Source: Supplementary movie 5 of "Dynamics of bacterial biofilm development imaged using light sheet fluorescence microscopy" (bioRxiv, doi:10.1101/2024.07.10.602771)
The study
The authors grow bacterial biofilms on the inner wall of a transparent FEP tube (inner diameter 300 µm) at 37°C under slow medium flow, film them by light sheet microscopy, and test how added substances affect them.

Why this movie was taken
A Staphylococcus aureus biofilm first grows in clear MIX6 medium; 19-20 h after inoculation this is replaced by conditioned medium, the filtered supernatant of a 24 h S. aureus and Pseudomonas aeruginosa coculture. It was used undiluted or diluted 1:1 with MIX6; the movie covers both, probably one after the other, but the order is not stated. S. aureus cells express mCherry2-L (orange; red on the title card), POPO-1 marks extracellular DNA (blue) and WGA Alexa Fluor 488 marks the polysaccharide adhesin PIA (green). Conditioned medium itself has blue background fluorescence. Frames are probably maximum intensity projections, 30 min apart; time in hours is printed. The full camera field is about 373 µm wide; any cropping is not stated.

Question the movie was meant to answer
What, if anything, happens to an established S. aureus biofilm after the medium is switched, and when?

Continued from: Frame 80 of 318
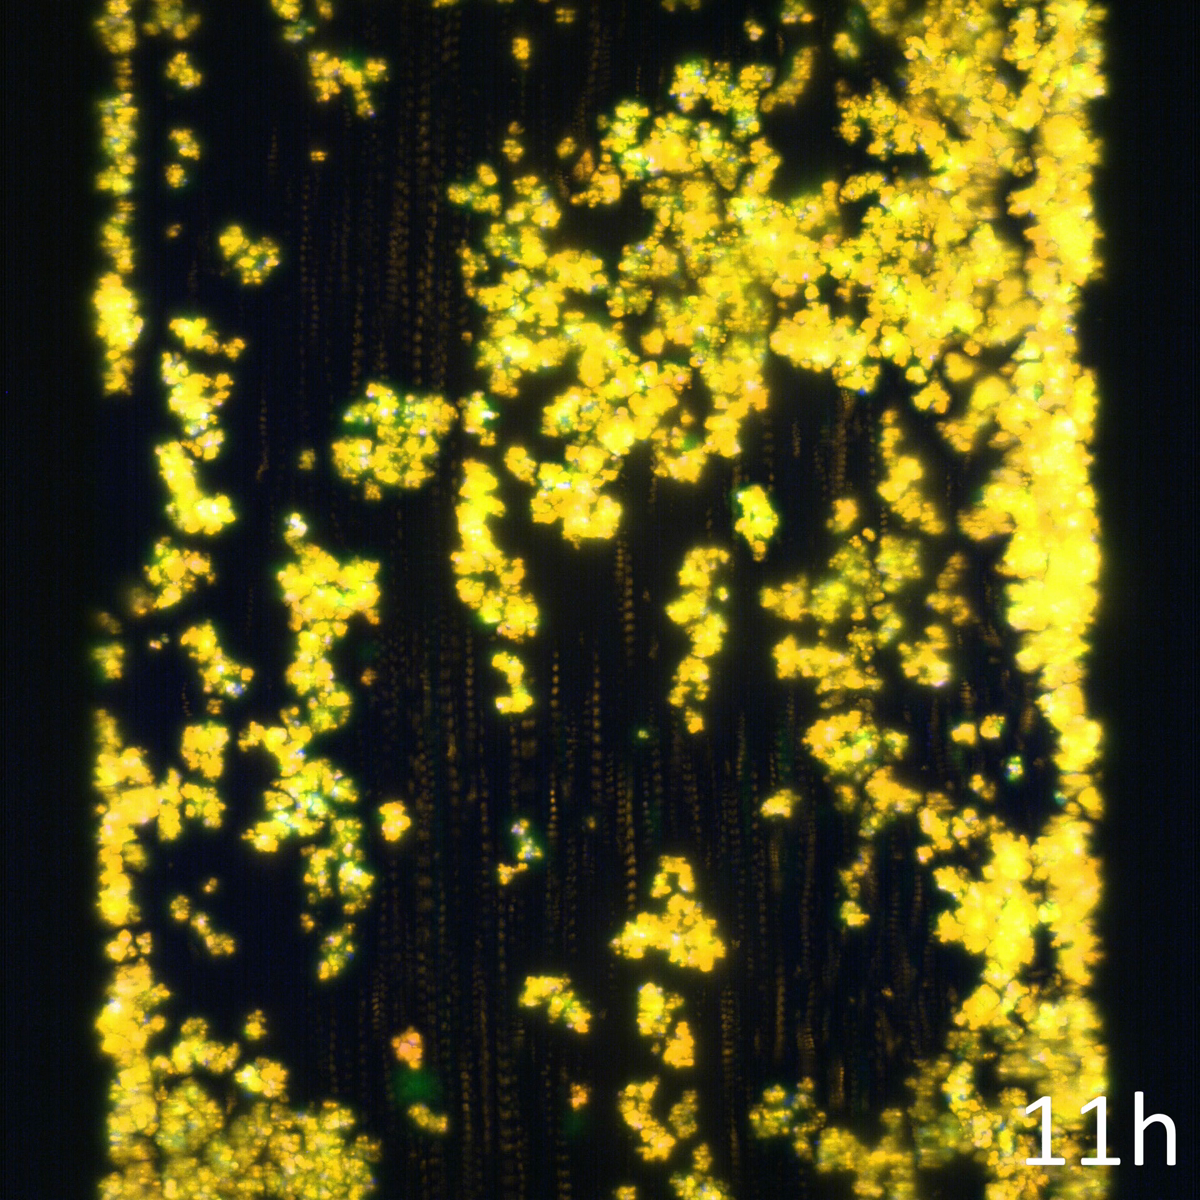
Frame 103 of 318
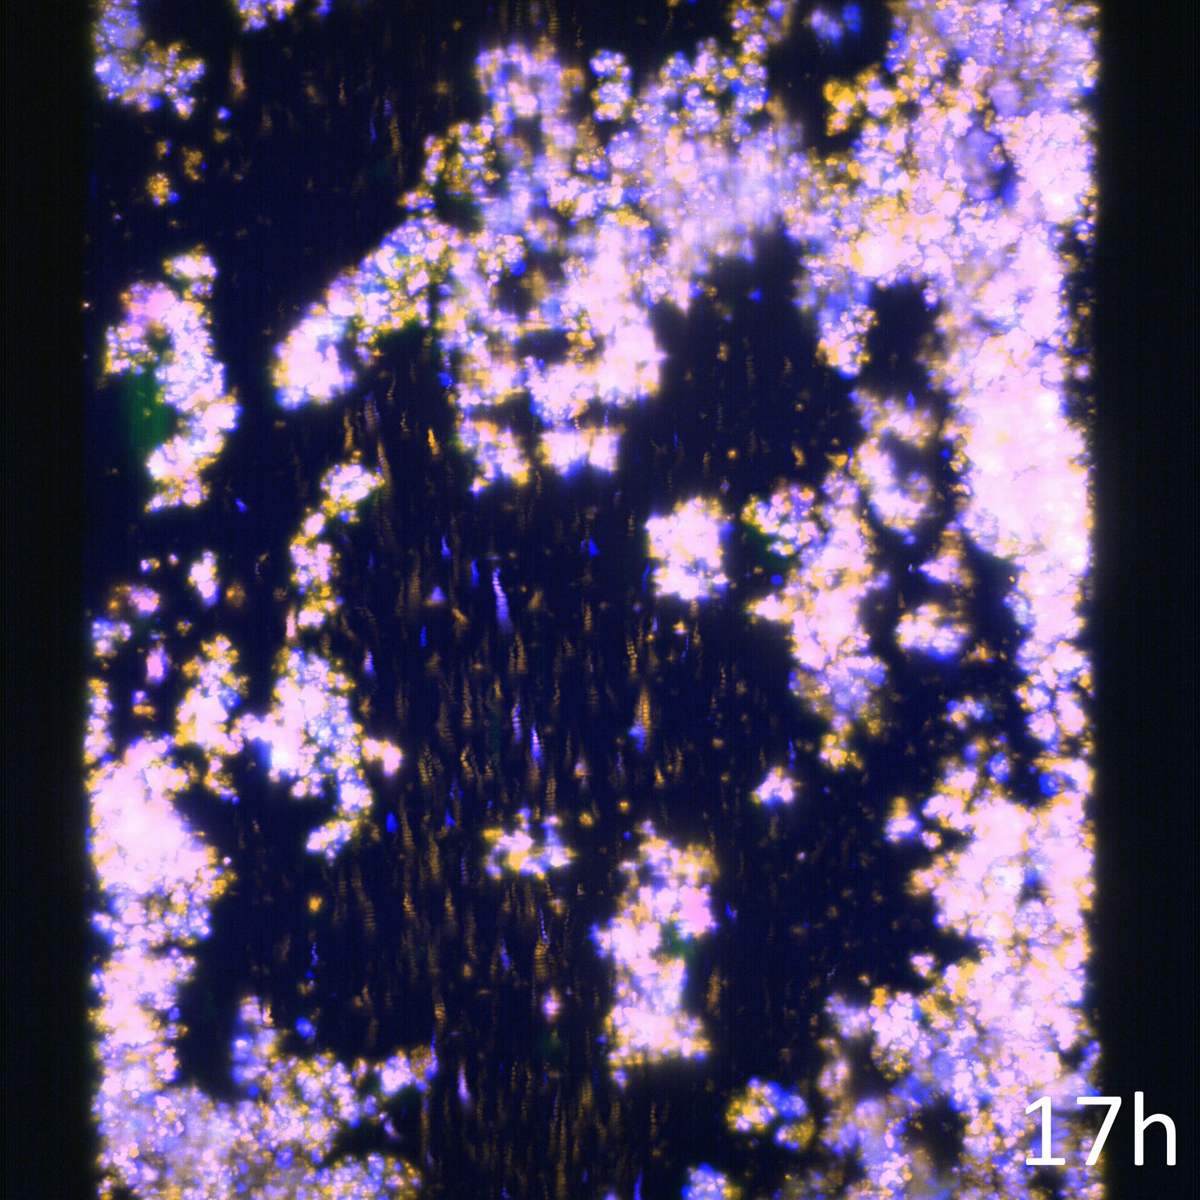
The Staphylococcus aureus biofilm now becomes rich in accessible DNA, several hours before the nominal medium switch. POPO-1 climbs from isolated spots to nearly every colony, clearly above the lumen haze from about 13.5 h and strong by 16 h, while mCherry and WGA remain strong. A subset of cells probably lyses or becomes leaky, perhaps through the autolysin Atl or prophages, and the positively charged matrix could retain the released DNA. POPO-1 cannot separate free eDNA from DNA in permeable dead cells, and dye accumulation or display changes could exaggerate the rise. Many mCherry-rich grains at colony edges show little POPO-1, perhaps newer, intact cells.

The lumen itself carries a diffuse POPO-1-channel haze that grows from about 9.5 h, peaks near 13.5 h and fades by 16 h. Dissolved DNA from lysing cells would do this, but a change in dye or medium would too.

Colonies shift the same way along the axis by up to about 14 µm at 12 h, then hold their places until 16.5 h, so the DNA rise is not simply new growth. At 17 h, in one 30 min step, the central column is gone, the raft has lost its lower right part and formed an arch, and axial trails give way to scattered specks. This repeats the 11 h upheaval, again with signs of slowed flow. Drifting POPO-1-positive, mCherry-poor particles suggest dead cells or eDNA debris shed by the biofilm. High eDNA is therefore a pre-switch baseline.

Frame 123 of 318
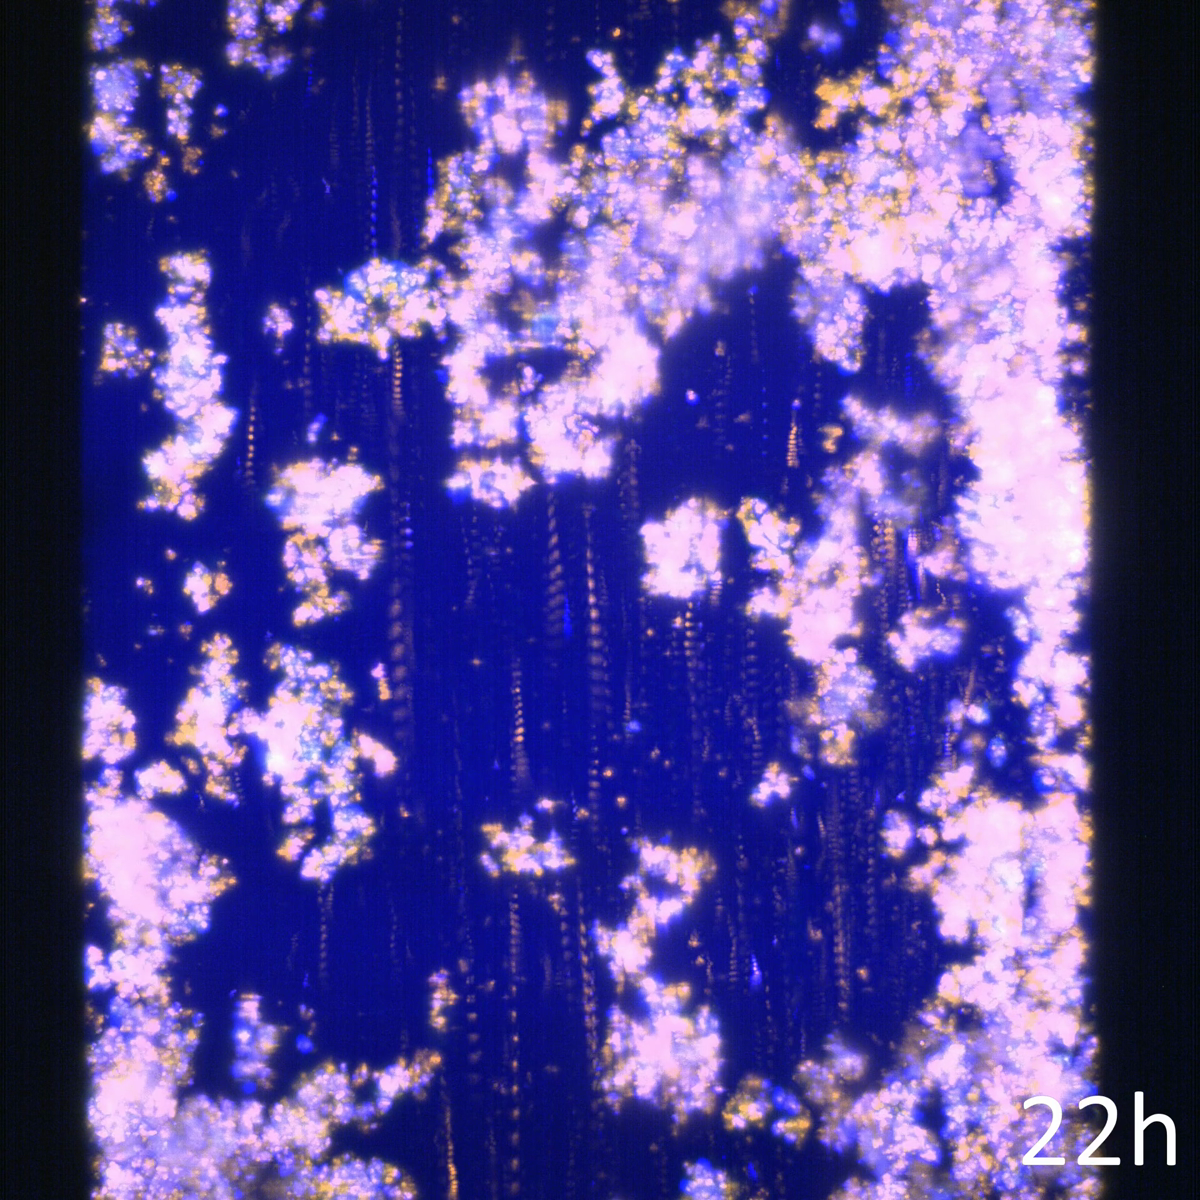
The Staphylococcus aureus biofilm meets the conditioned medium and, so far, stays together. The filtrate's own fluorescence in the lumen starts to rise at about 16.5-17 h, is half-way up by 17.5 h and is near its plateau by 19-20 h. Its arrival ahead of the nominal switch suggests the printed clock starts after inoculation, so my countdowns to the switch ran somewhat long. The 17 h rearrangement coincides with this arrival, but a similar one at 11 h came without filtrate, so handling of the flow is a likelier cause than matrix digestion.

As the medium enters, the raft loses its left tip, and a similar mass appears on the thin cluster farther along the tube, probably the same piece relodged. From 18 to 22 h colonies hold position and barely change outline, with mCherry and WGA still strong. Any LasA, nuclease, protease or surfactant activity has therefore not visibly dismantled the biofilm within about 5 h of first exposure, or about 3 h at full background. Little expansion could mean slowed growth, but colonies were already nearly static at 12-15 h.

Colonies look richer in POPO-1, but medium background adds to a signal already near the top of its range, so further lysis is unproven. Drifting particles show that shedding continues.

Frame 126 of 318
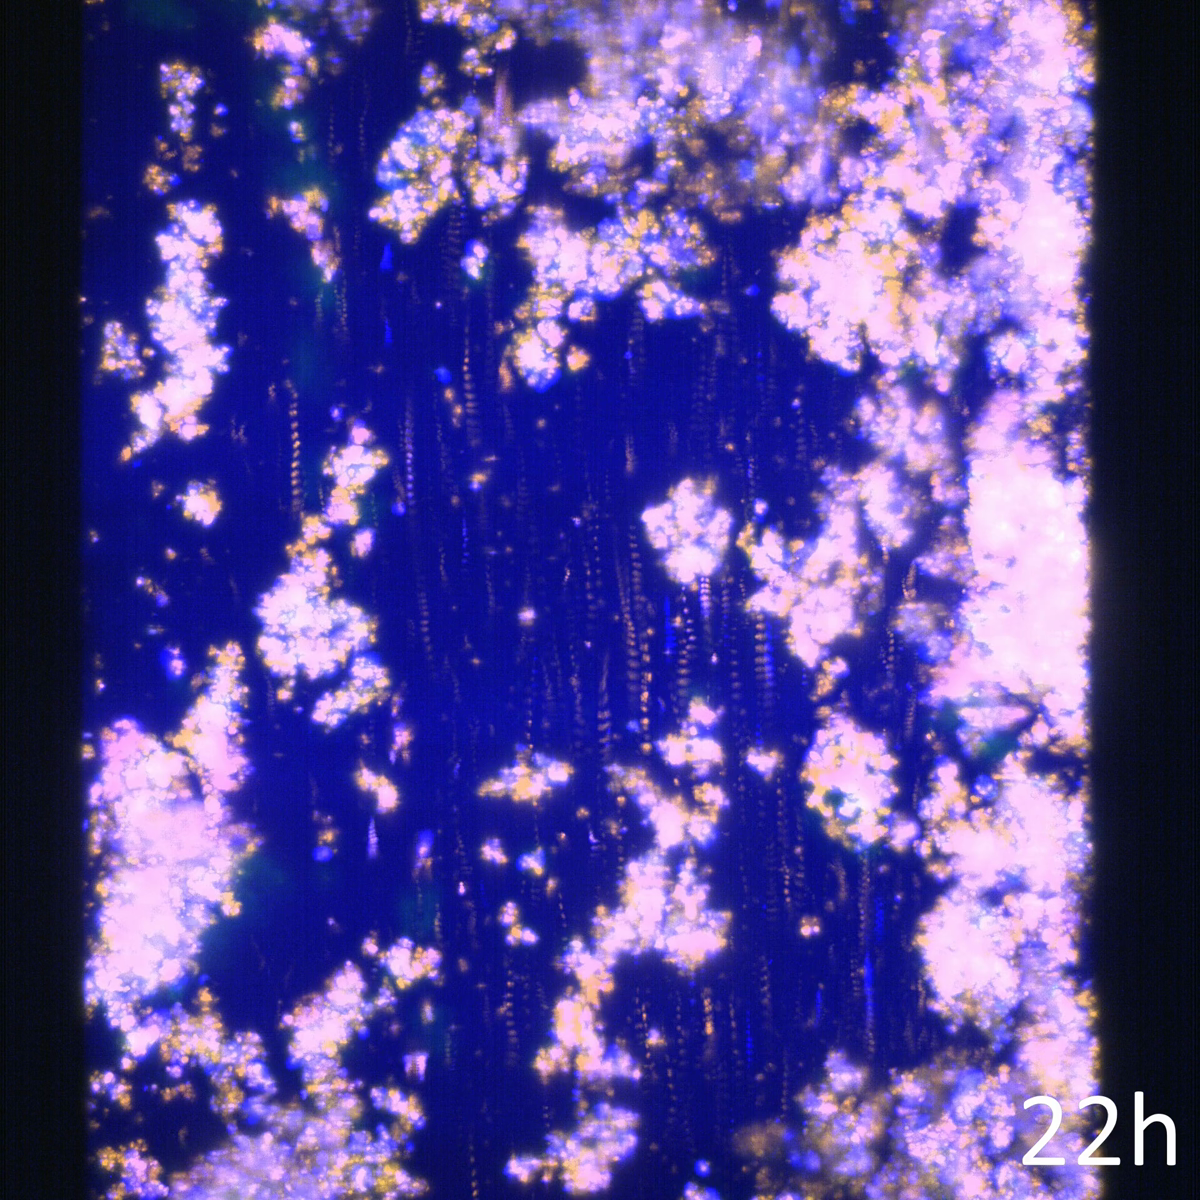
The Staphylococcus aureus biofilm is wrenched out of shape, abruptly, after several quiet hours in conditioned medium. While the clock still reads 22 h, the raft loses its broad lower part, leaving separate lobes upstream or downstream of the newly cleared lumen. Part of it probably slid along the axis, since a rosette resembling its old left tip now sits farther along the tube, and several left-side colonies are displaced the same way by up to about 25 µm. The compact central colony and dense right wall stay nearly in place, so this is not a simple field shift.

This is the third such upheaval, after those at 11 and 17 h, each completed within one 30 min step and about 6 h apart, with many colonies moving in the same direction along the axis. So regular a rhythm suggests a recurring disturbance of the flow, perhaps at a pump or syringe, rather than the filtrate. The authors' film of an unexposed S. aureus biofilm shows similar abrupt rearrangements near 6, 11, 17 and 21 h. Filtrate enzymes or surfactants could still have weakened the anchors that gave way.

Surviving lobes keep strong mCherry, favouring loss of anchorage over wholesale lysis. Faint WGA-rich, mCherry-poor haze also appears in the gaps, possibly PIA stretched or freed from colonies, though moving material could produce it too.

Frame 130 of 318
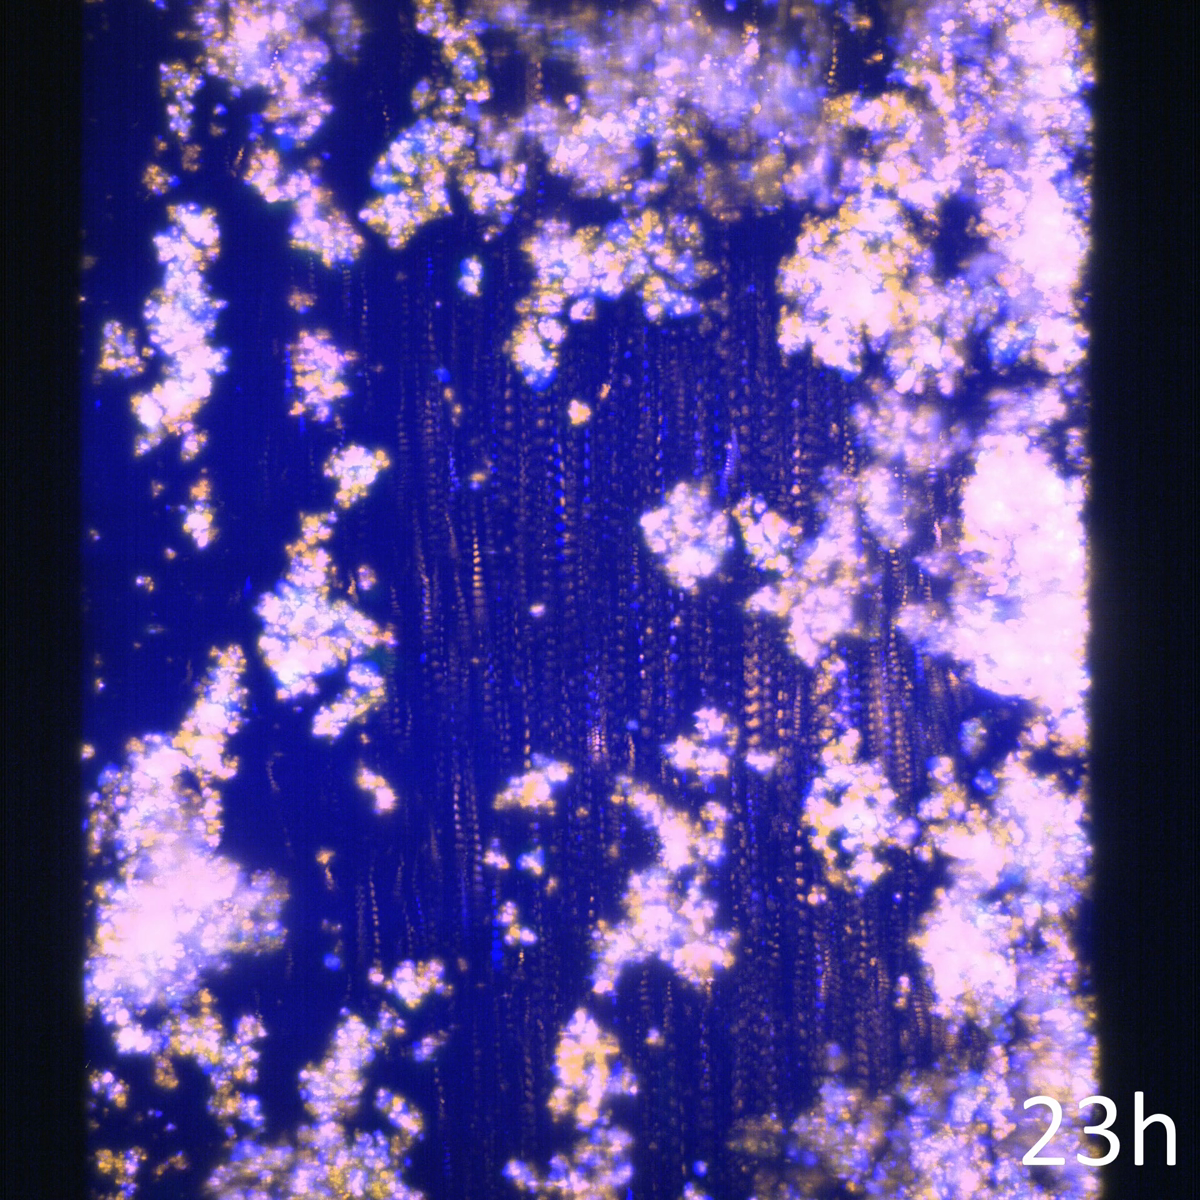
The Staphylococcus aureus biofilm settles after its upheaval, while far more loose material now travels through the lumen. By the first view at 23 h, beaded axial trails are abundant through the middle and right of the tube, and they remain so, though somewhat fainter, later in that hour. Most carry mCherry, suggesting shed cells or small clumps rather than only lysed debris; a few are POPO-1-rich, probably dead cells or DNA-bearing fragments. Local colonies barely shrink, so much of this material may come from upstream. Filtrate enzymes could be loosening the biofilm, but altered flow could also change how drifting particles register.

The lower-left mass now extends a lobe into the former WGA haze, and colony pieces likewise occupy or border haze sites at the upper left and right wall. This corrects my suggestion of freed PIA: that haze was more probably moving colony caught between channel exposures. Attached colonies keep strong mCherry and WGA, so wholesale dispersal has not occurred.

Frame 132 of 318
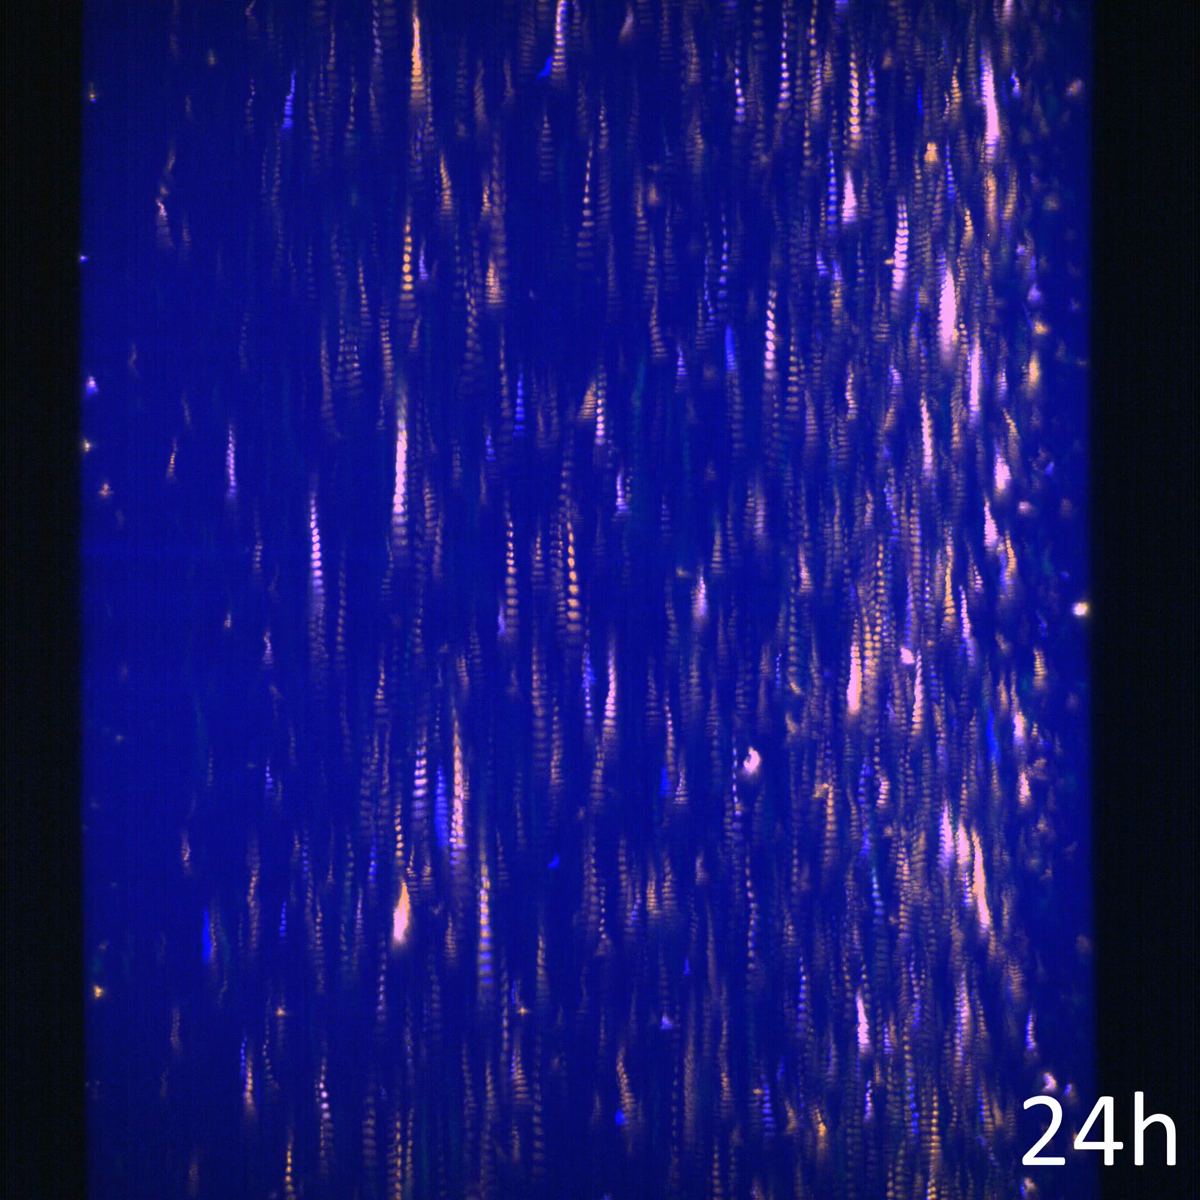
The Staphylococcus aureus biofilm has lost its grip almost completely, about 7 h after the filtrate began to enter. Between the 23 h view and this one, every large colony leaves the wall, including the compact central colony and dense right-wall mass that withstood the 22 h upheaval. Only a few specks remain along the wall, with no WGA-rich footprint, so cells and matrix left together. That fits detachment better than lysis in place. An unexposed biofilm in the authors' other film still covers its wall at this age and keeps thickening.

The lumen now carries many trails of drifting fragments. Many keep mCherry and larger ones combine it with matrix signals, suggesting cell clusters, while POPO-1-rich, mCherry-poor pieces are probably dead cells or DNA debris. Some of the traffic at 23 h may have been early shedding.

A long delay followed by sudden collapse would suit proteases or nuclease weakening attachments until shear wins, with detaching masses perhaps dragging others away. Rhamnolipids are another candidate: with caprylic acid they disrupted S. aureus biofilms under flow (PMC4909806). The collapse comes 1.5 h after the last upheaval, off their roughly 6 h rhythm, and none of those cleared the wall. A stronger flow surge or a passing bubble could still have done it, so timing alone does not prove the filtrate caused it.

